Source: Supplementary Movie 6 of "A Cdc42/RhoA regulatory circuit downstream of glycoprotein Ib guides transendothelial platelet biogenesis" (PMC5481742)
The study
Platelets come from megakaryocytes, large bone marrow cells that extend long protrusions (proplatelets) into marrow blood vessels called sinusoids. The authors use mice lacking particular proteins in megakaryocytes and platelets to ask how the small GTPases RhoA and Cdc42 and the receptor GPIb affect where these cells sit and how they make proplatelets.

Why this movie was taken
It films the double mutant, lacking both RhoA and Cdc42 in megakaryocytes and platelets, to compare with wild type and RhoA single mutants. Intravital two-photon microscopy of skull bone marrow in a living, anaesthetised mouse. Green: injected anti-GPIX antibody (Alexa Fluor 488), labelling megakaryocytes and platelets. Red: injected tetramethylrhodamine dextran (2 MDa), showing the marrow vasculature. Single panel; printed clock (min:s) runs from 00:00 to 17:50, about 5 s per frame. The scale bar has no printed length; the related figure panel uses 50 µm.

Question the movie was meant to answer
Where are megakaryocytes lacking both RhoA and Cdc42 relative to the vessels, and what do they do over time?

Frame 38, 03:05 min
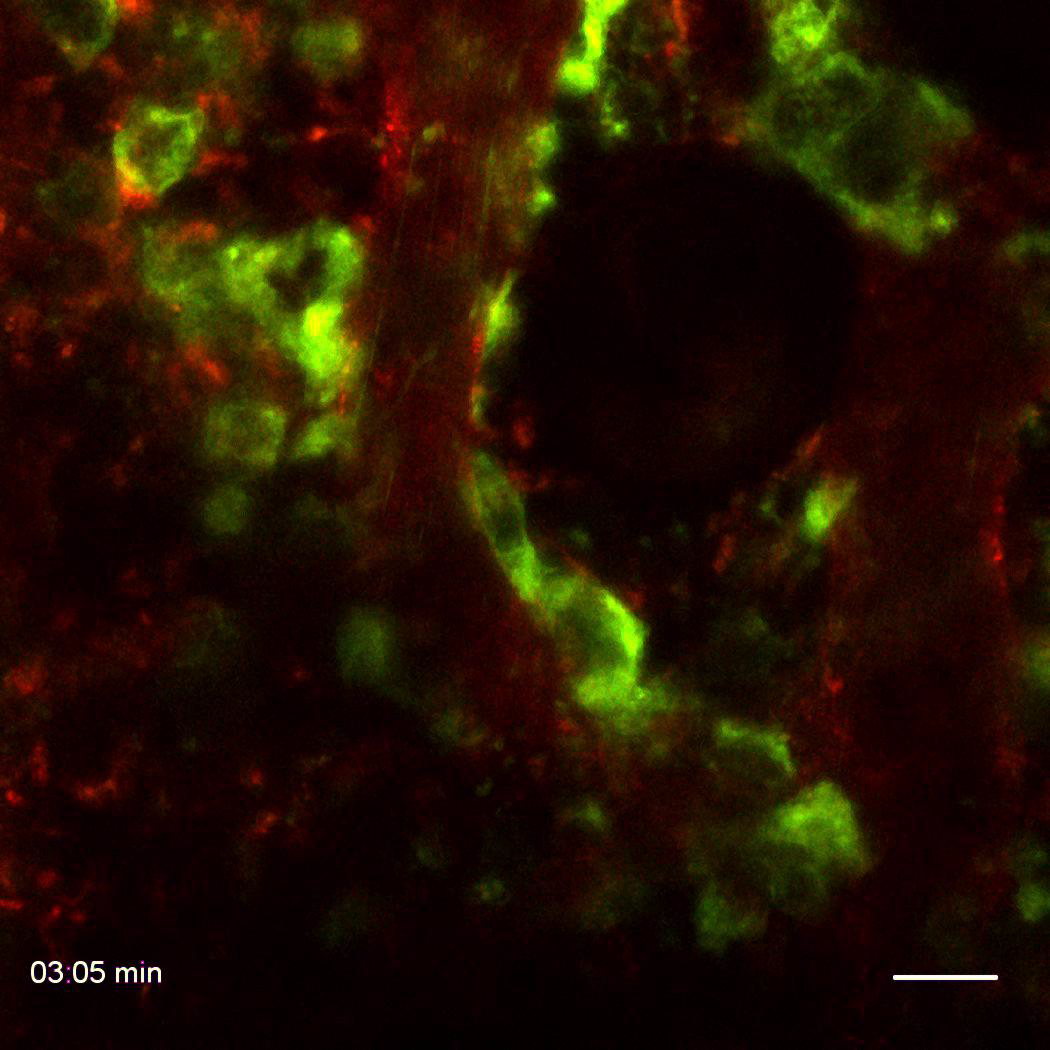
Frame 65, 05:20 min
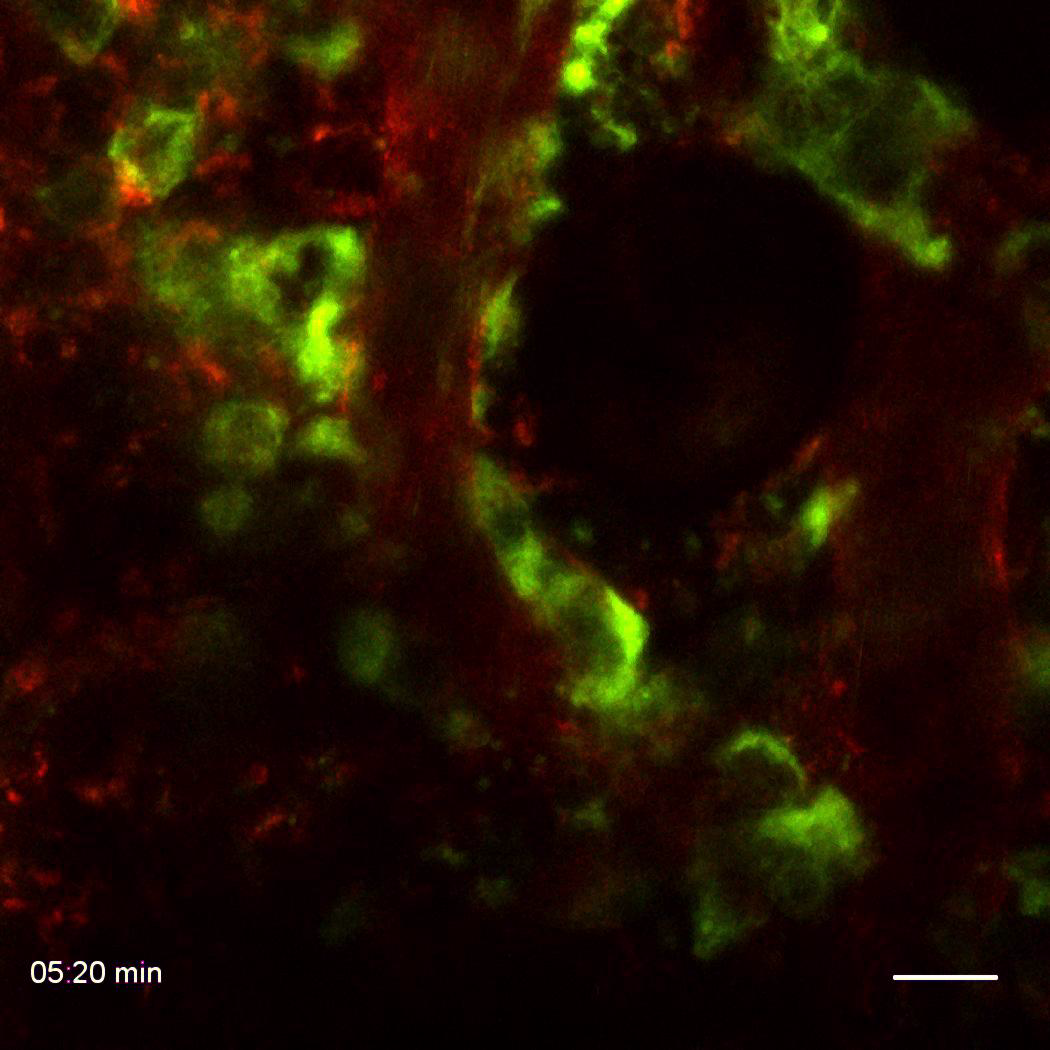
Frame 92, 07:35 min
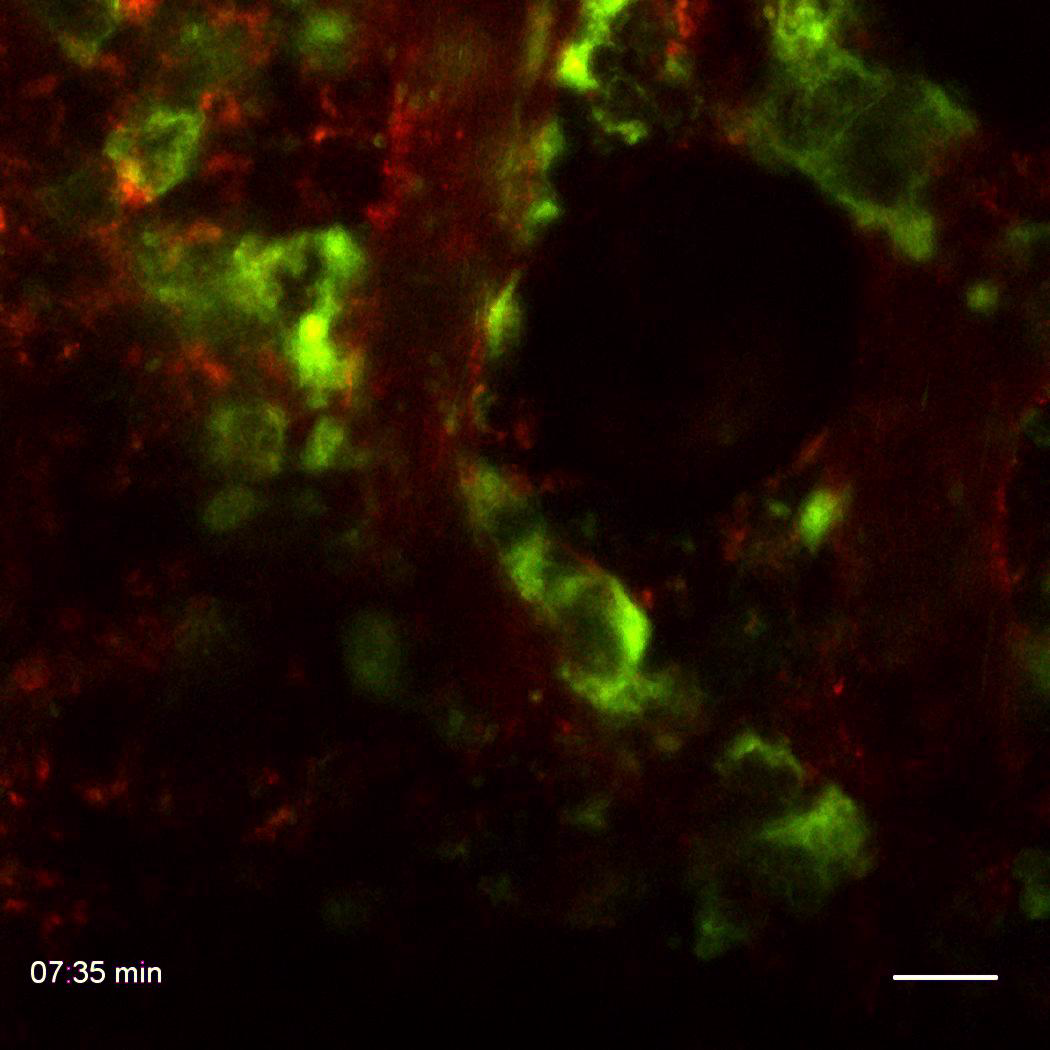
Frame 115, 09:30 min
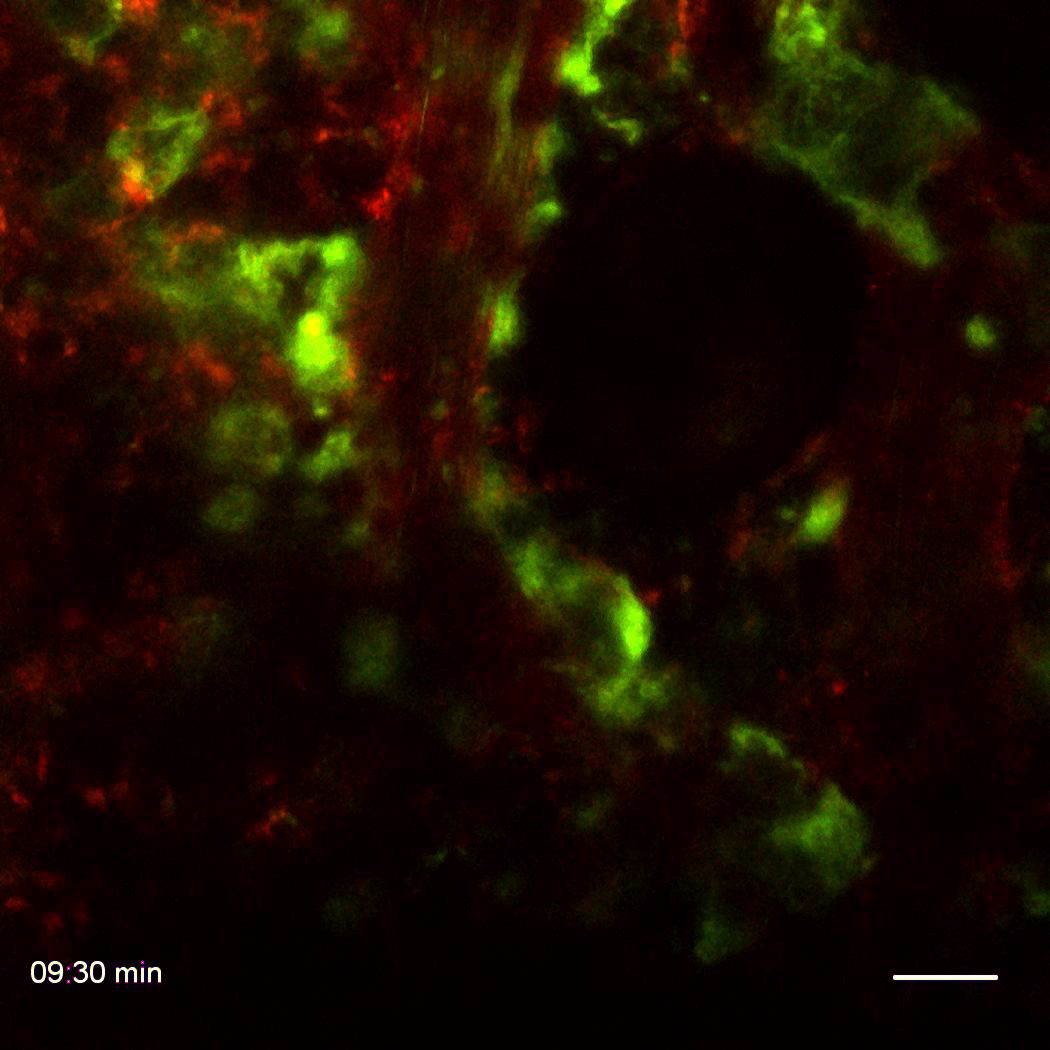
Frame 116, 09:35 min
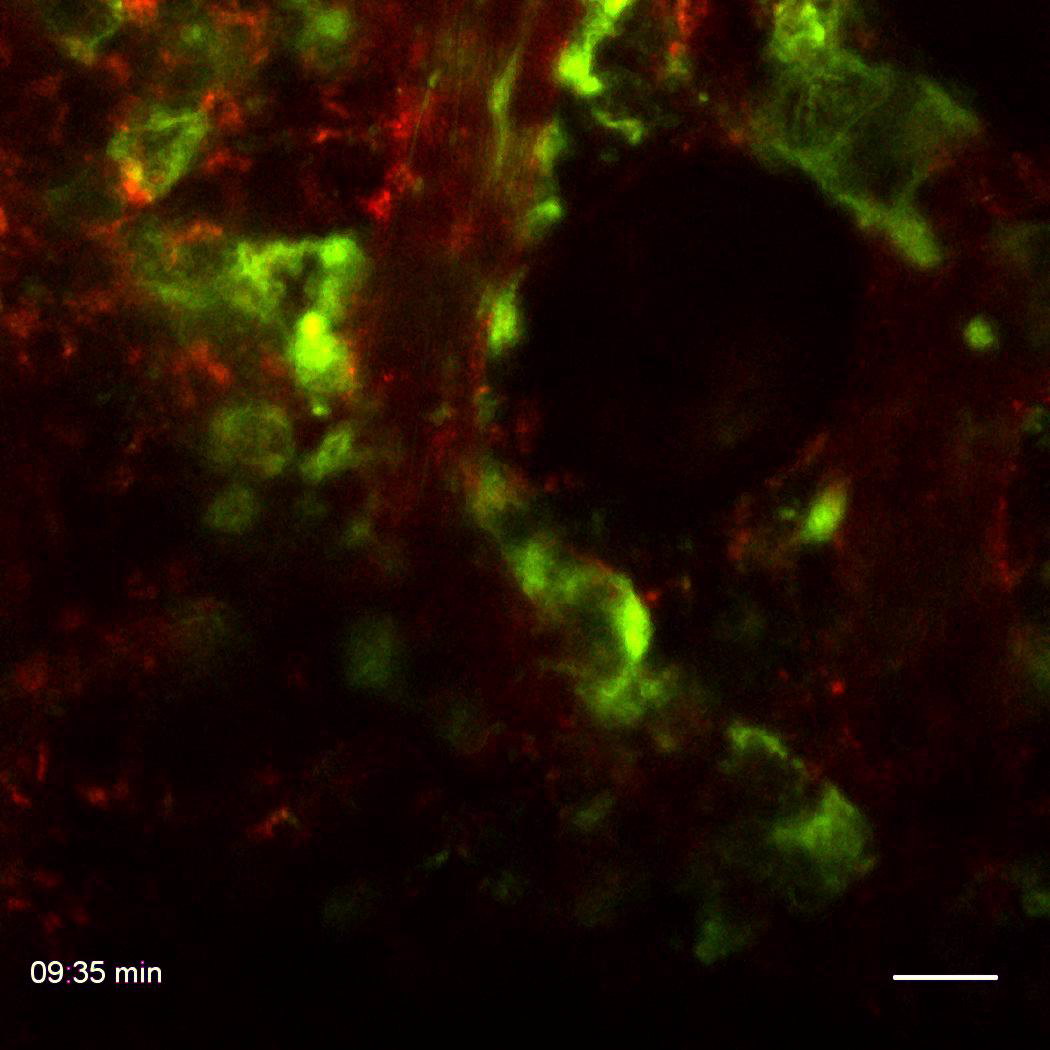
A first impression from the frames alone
A rounded GPIX-positive body slides along a megakaryocyte, parts from its tip and then creeps. Seen: a ring-like body about 12 µm across (if the bar is 50 µm) appears by 01:35, moves along the flank, blends with the tip by 05:20, is separate at 05:50, then slows and becomes oval. Viewed only from 05:20 to 05:50, it would be scored as fragment shedding. Inference: a small migrating cell that carries GPIX or platelets, or a fragment that stays adhered to its parent, could do this. The slowing suggests a change from crawling on the megakaryocyte to firm adhesion. Nothing in the background explains it.

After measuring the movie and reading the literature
A platelet-like body slides off a megakaryocyte
In one film of marrow from a mouse lacking RhoA and Cdc42 in megakaryocytes, one small round GPIX-labelled body moves along the side of a large megakaryocyte for about four minutes, parts from its tip within about ten seconds and then moves on, unevenly and in the end slowly, down the vessel; what the body is and what moves it were not tested.

One body in one film is the whole basis here. Lineage and attachment in depth could not be tested, because there is no nuclear or leukocyte label and only one plane. The flow test came out mixed.

The observation holds. Megakaryocytes lacking RhoA and Cdc42 crowd around sinusoids. A small GPIX-positive ring sharpens out of haze on one cell's flank at frames 12-20, moves to the tip, overlaps it at about frames 48-69, and is isolated from frame 71. The kymograph shows one continuous trace, and drift is about 12 px at most against a 207 px path.

The first reader's account of the motion needs changing. The body moves at 12-16 px/min on the flank, jumps about 22 px in ten seconds, moves on at 12-34 px/min, then falls to 3-6 px/min. The jump points mostly sideways. Later motion is downward, like 2 of 2 other clearly advancing small bodies in that vessel, but other short tracks and streak axes gave no clean flow direction. So drag by blood with sticking and release is plausible, not shown; active migration is not excluded.

Was it already free? A gap is visible at frames 32-46, so the warning about scoring shedding from a short clip is fair. Yet the dip was incomplete until frame 71, and the tip edge sits about 5 px further back after parting, though the overlap confounds this. A bud on a hidden neck, or a swap of bodies during the overlap, remains possible.

What is it? Its green peak exceeds the brightest parts of the megakaryocyte in 8 of 9 frames, favouring a platelet or fragment over a leukocyte, about 60 to 25. Double-mutant platelets are scarce and about twice normal size by scatter. Width is 10-12 µm by the published bar or 4-5 µm if the bar is really 20 µm. The smaller reading rests on field widths and one free small body, and the caption contradicts it.

Movie 5, a RhoA single mutant, shows a related release with a visible neck; no other movie showed the full sequence, though three were only screened. The paper does not describe this event in the text, Figure 4 or the supplements opened. The nearest opened work describes free megakaryocyte pieces in sinusoids, and another sorts platelet motion on inflamed walls. What is left is one untested case of a known kind, useful mainly as a caution.

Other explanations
1. A leukocyte carrying antibody or platelets, or a platelet moved by an unlabelled leukocyte: about 25%. For: ring-like rim, steady motion along the megakaryocyte, 10-12 µm by the published bar, and the uneven course is not clearly flow-driven. Against: very bright green; too small if the bar is 20 µm; no turning seen.
2. Shedding of a bud joined to this megakaryocyte until 05:50 by an unseen neck: about 25%; this is a subset of the megakaryocyte-lineage explanation, not added to it. For: incomplete dip before frame 71, haze on the flank at the start, a sudden jump, a tip edge about 5 px further back after parting. Against: a visible dark gap in green at frames 32-46, and a distinct profile minutes before parting.
3. Something else, including two bodies exchanged during the overlap at frames 48-69: about 13%. One body leaving the tip region need not be the one that arrived.
4. Drift, focus or splice artefact as the whole cause: about 2%. The first appearance is partly a focus change.

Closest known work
Nearest opened: PMC6211653 (passages): in mouse marrow most megakaryocytes enter sinusoids as protrusions over 3 µm wide, which detach as free pieces; live imaging with electron microscopy showed one scission inside the marrow. Same: free megakaryocyte pieces in sinusoids. Differs: wild type, and no body sliding along a flank in the passages read.
PMC5481742 (source, opened): large fragments released by RhoA single mutants; differs in genotype and visible neck.
PMC7666582 (opened, passages): platelets on inflamed vessel walls are sorted into rolling (over 5 µm/min with flow), leukocyte-dependent motility, adherence and migration. Same: slow wall-bound platelet motion. Differs: tissue, inflammation, genotype. Our body runs at about 1.4-13 µm/min apart from the jump and the 16 µm/min segment just after it if the bar is 50 µm, or 0.6-5 if 20 µm, so scale decides the class.
PMC6494422 and PMC10572188 (abstracts only): neutrophil uptake by megakaryocytes; embryonic platelet budding.
Left as new: one described case of a GPIX-positive body moving along a megakaryocyte before parting, in the double mutant.

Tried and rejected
Drift as the cause. Splices: two green-less frames, brief shakes near frames 114-122 and 167-170, and a near-repeat at the last frame pair; none coincides with parting. 'Crawl then simple arrest' replaced by slide, overlap, jump and uneven slowing. 'No tip recoil', stated in my first version by eye, is withdrawn: a roughly 5 px shift exists but is confounded. 'Moves like every nearby body' is narrowed to 2 of 2 clearly advancing ones. Flow map by blob tracking was too noisy, and streak orientation was broad and includes body and noise edges. Tip template tracking was confounded by the merged body. Automated small-object sizes across movies mixed platelets with texture and were not used.

